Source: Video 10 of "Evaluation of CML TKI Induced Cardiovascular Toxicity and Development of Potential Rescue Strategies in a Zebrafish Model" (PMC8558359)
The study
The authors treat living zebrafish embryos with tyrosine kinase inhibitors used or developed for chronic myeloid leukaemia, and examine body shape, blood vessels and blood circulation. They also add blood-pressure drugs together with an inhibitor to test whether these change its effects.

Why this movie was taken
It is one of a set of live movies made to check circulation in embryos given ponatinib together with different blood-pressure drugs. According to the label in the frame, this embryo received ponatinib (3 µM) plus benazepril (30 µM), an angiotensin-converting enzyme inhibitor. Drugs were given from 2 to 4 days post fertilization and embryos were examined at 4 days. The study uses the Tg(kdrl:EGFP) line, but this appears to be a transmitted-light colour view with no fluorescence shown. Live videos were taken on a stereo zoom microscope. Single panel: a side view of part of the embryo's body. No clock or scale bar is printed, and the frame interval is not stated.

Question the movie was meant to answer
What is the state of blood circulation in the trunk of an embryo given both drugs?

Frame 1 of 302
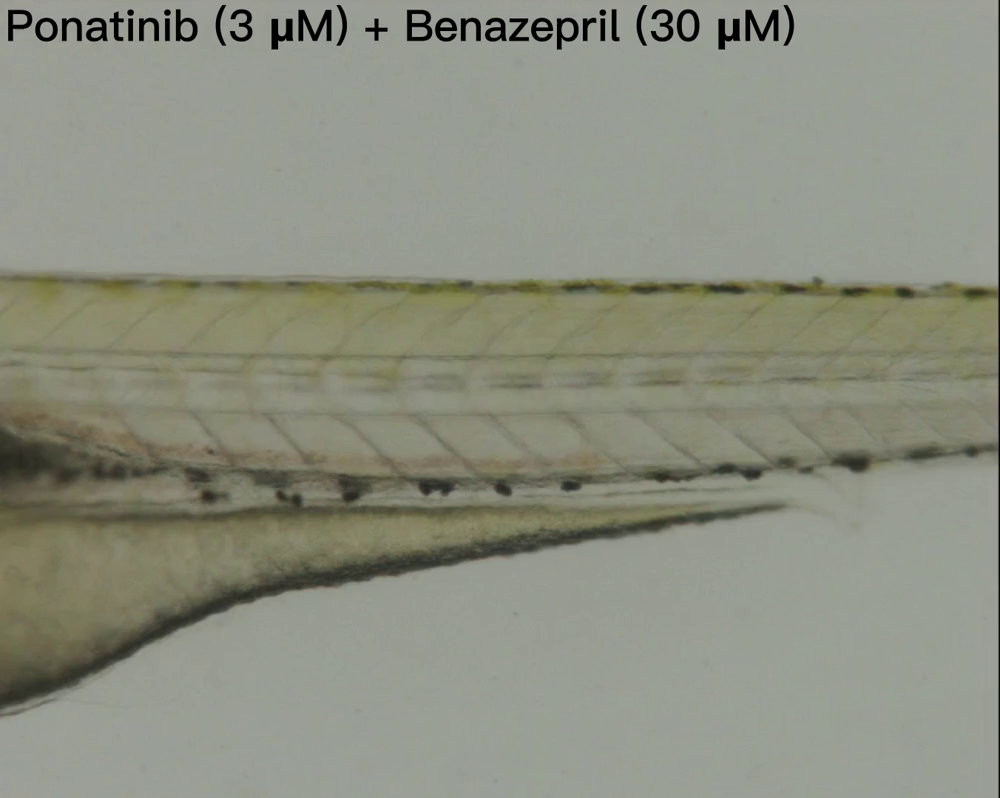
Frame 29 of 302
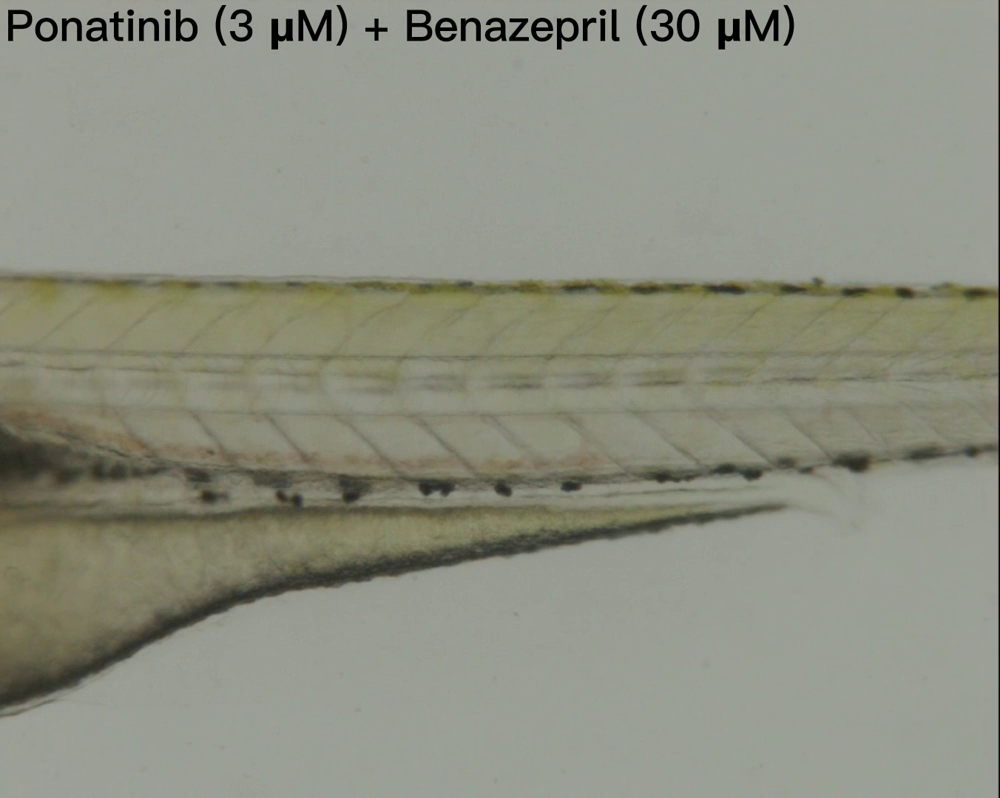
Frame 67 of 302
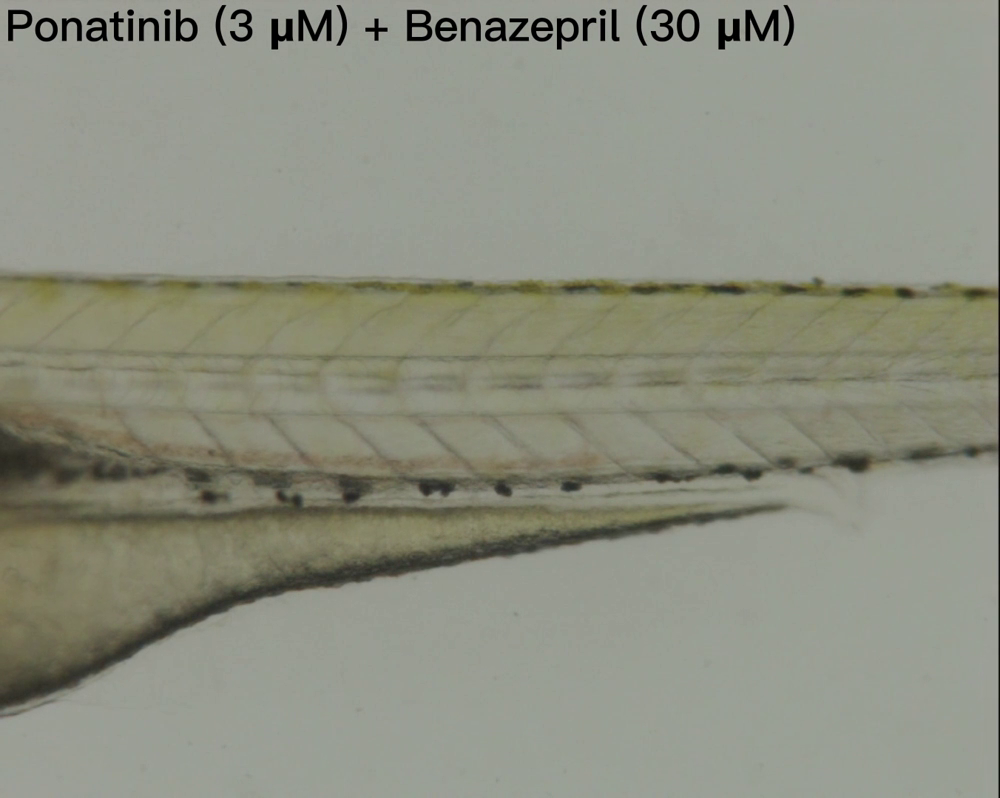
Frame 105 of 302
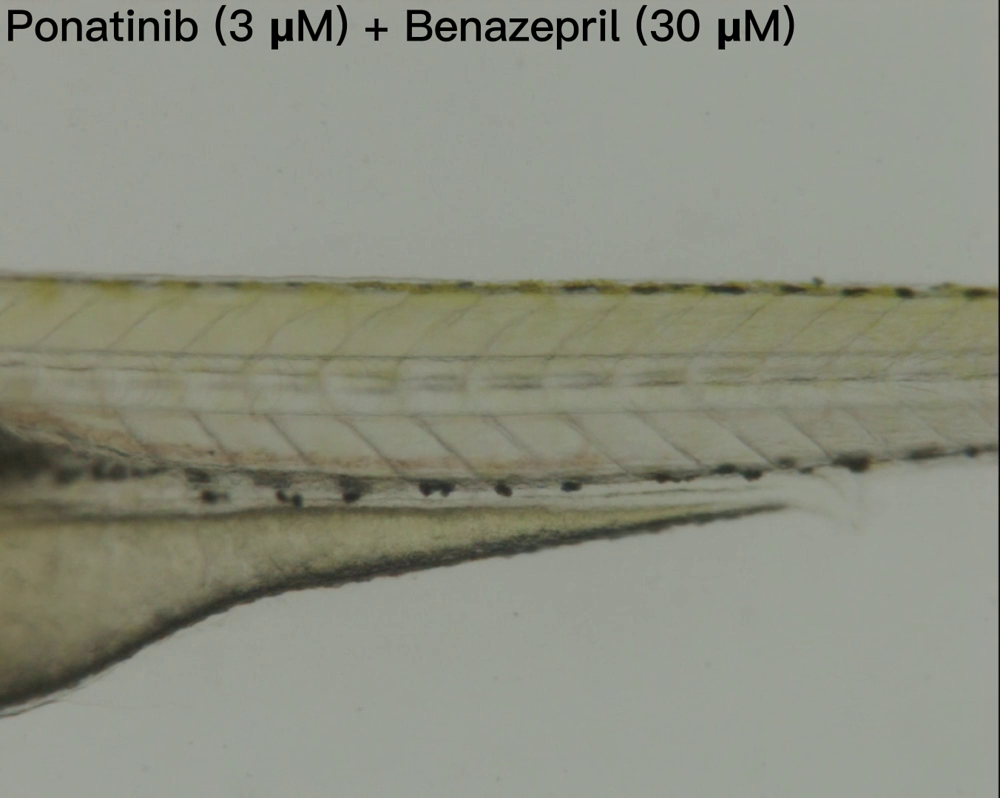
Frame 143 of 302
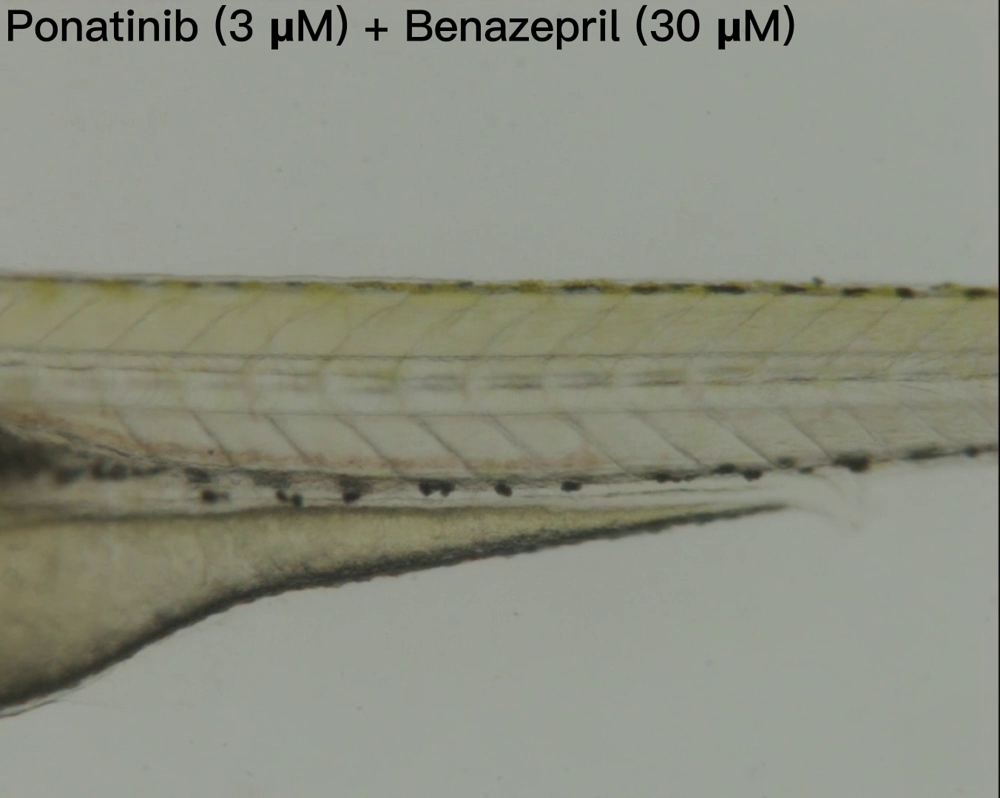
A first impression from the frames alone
Blood short-circuits from aorta to vein before reaching the tail. Seen: cells or plasma gaps leave the aorta, run down this link (around frames 65-105, 150-200 and 245-290) and join a venous column that starts abruptly there; no movement is detected tailward. Known: in a normal embryo at this age blood passes well into the tail before returning. Inference: the circuit is shortened rather than uniformly slowed. The link may be an intersegmental vein carrying most of the return, a retained or abnormal arteriovenous connection, or the last open path after vessels farther back closed. A stable detour is a more specific drug outcome than weak flow or stopped flow.

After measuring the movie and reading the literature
Blood turns back early through a side link
In one zebrafish embryo given ponatinib plus benazepril, blood in the main trunk artery appears to drop through one short vessel into the main vein and flow back toward the head, while no moving cells can be detected in the artery or vein farther toward the tail.

First, what is missing: there is no endothelial image, time course or sibling count for this embryo, so the identity, duration and cause of the link are untested. The whole pattern is in 1 embryo and in 0 of 5 other movies.

In a normal 4-day zebrafish, blood runs down the dorsal aorta into the tail before returning by the axial vein. The DMSO movie shows motion across the whole field. In the ponatinib plus benazepril embryo, motion traces one hairpin: aorta, a short descending vessel about three segments before the vent, and the vein back toward the head. A separate colour map shows the same hairpin, the red venous column ending at the foot of the link. Two plasma gaps were followed down the aorta to the bend; one was followed part-way into the link and neither into the vein. Venous stripes run headward from there. Farther back, aorta and vein look like muscle. Strong synthetic gaps were recovered there, weaker ones poorly or not, so sparse or plasma-only flow remains possible. The link is probably not the only return: venous motion is stronger headward, and an intersegmental vessel at x about 470 shows occasional passage.

Other movies separate the two parts. In captopril, detectable aortic flow also ends before the vent, with no direct link seen at the end. In valsartan, one link traced from the aorta carries blood to the vein, yet aortic flow continues tailward. Ponatinib alone and with macitentan show no vessel flow, so links cannot be tested there.

The best reading, about 55%, is an intersegmental root still open to both aorta and vein, acting as the last exit. A faint vessel without detectable flow lies just headward of it, and such three-way connections are normal, transient, perfused shunts (PMC6737902). The paper shows that ponatinib narrows the aorta, but no block behind the link was seen. Steal, an ordinary vein, a malformation and overlap remain open.

The paper reports constriction (22/34, Figure 4A) and 'defective circulation', not a detour. Figure 1 shows fine aorta-to-vein vessels in DMSO too, so the vessel itself need not be abnormal. What is left as new is one treated embryo in which such a path appears to end detectable circulation. A 'specific drug outcome' is not shown, and benazepril cannot be separated from ponatinib. Imaging vessels and red cells together from 2 to 4 dpf in DMSO and ponatinib siblings would decide.

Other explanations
1) Steal: the open link itself starves the tail. About 15%. For: valsartan aortic speed falls past the links, 4.0, 3.0, 2.0 px/frame (single estimates without error bars). Against: tail flow persists there; captopril loses it with no link seen. 2) Ordinary venous intersegmental vessel passing beside the aorta. About 12%. For: venous roots in the valsartan movie curve the same way, and its x about 760 link continues up into a red intersegmental vessel (0.119 vs 0.076), so it may be ordinary. Against: no detectable motion above the benazepril link, and one aortic gap turns into it. 3) New malformation of the endoglin/Alk1 type. About 8%. Against: those have enlarged axial vessels, whereas ponatinib is reported to narrow them; calibre not measured here. 4) Overlap in depth or artefact. About 7%. For: no gap was followed end to end. Against: both motion and colour maps show it, and the method gives uninterrupted trunk vessels in DMSO. Remainder: other links. Whether tail stoppage or the link came first cannot be read from one clip.

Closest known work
Nearest: PMC6737902 (passages opened). Secondary sprouts join primary intersegmental vessels in three-way connections with aorta and vein; at least 77.5% of future arterial ones (40 vessels, 43 embryos) are transiently a 'lumenised and perfused shunt', then resolve. Same: perfused aorta-to-vein path at an intersegmental root. Left as new: 1 treated embryo at 4 dpf in which such a path appears to be the far end of detectable circulation. PMC10110397 (passages opened): cites Sugden 2017 for aorta-to-cardinal-vein shunting with enlarged vessels and less intersegmental flow in endoglin mutants; differs in cause and calibre. PMC11632009 (passages opened): endoglin/Alk1 vein-cell enlargement starts malformations; an alk1 head shunt diverts flow from the trunk. PMC11441982 (passages opened): akt mutants, small aorta; arteriovenous malformations resolved by onset of circulation. Abstract openings only: PMC5607254, aorta-cardinal vein connections in mice without flow; PMC4269730, losartan eases alk1-knockdown malformations. Searches found no report of this detour under ponatinib, another kinase inhibitor or an ACE inhibitor; the search covers titles and abstracts only.

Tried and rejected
Raw SD map dominated by drift edges: replaced by registered, detrended maps. Frame-lag correlation peaked near zero lag (static and compression noise): replaced by kymographs and velocity tuning. Controls run: opposite direction, shuffled frames, off-vessel lines, injected gaps. Not run: link-only tuning in benazepril, true gap amplitude, vessel calibre, velocity tuning in DMSO and captopril. DMSO contrast in the SD map is lower and flow may be too fast for the frame rate, so a DMSO link could be missed. Captopril has weak venous motion up to x about 590 with no visible source, and intersegmental vessels crossing from aorta level to vein at x about 115, 270 and 425, so a shunt there is not excluded. Rejected: that the whole pattern is common to ponatinib co-treatments (0 of 4 other ponatinib movies). Withdrawn from my first draft: that two valsartan links carry aortic blood; only one was traced from the aorta. Absolute speeds not given (no frame interval or scale).

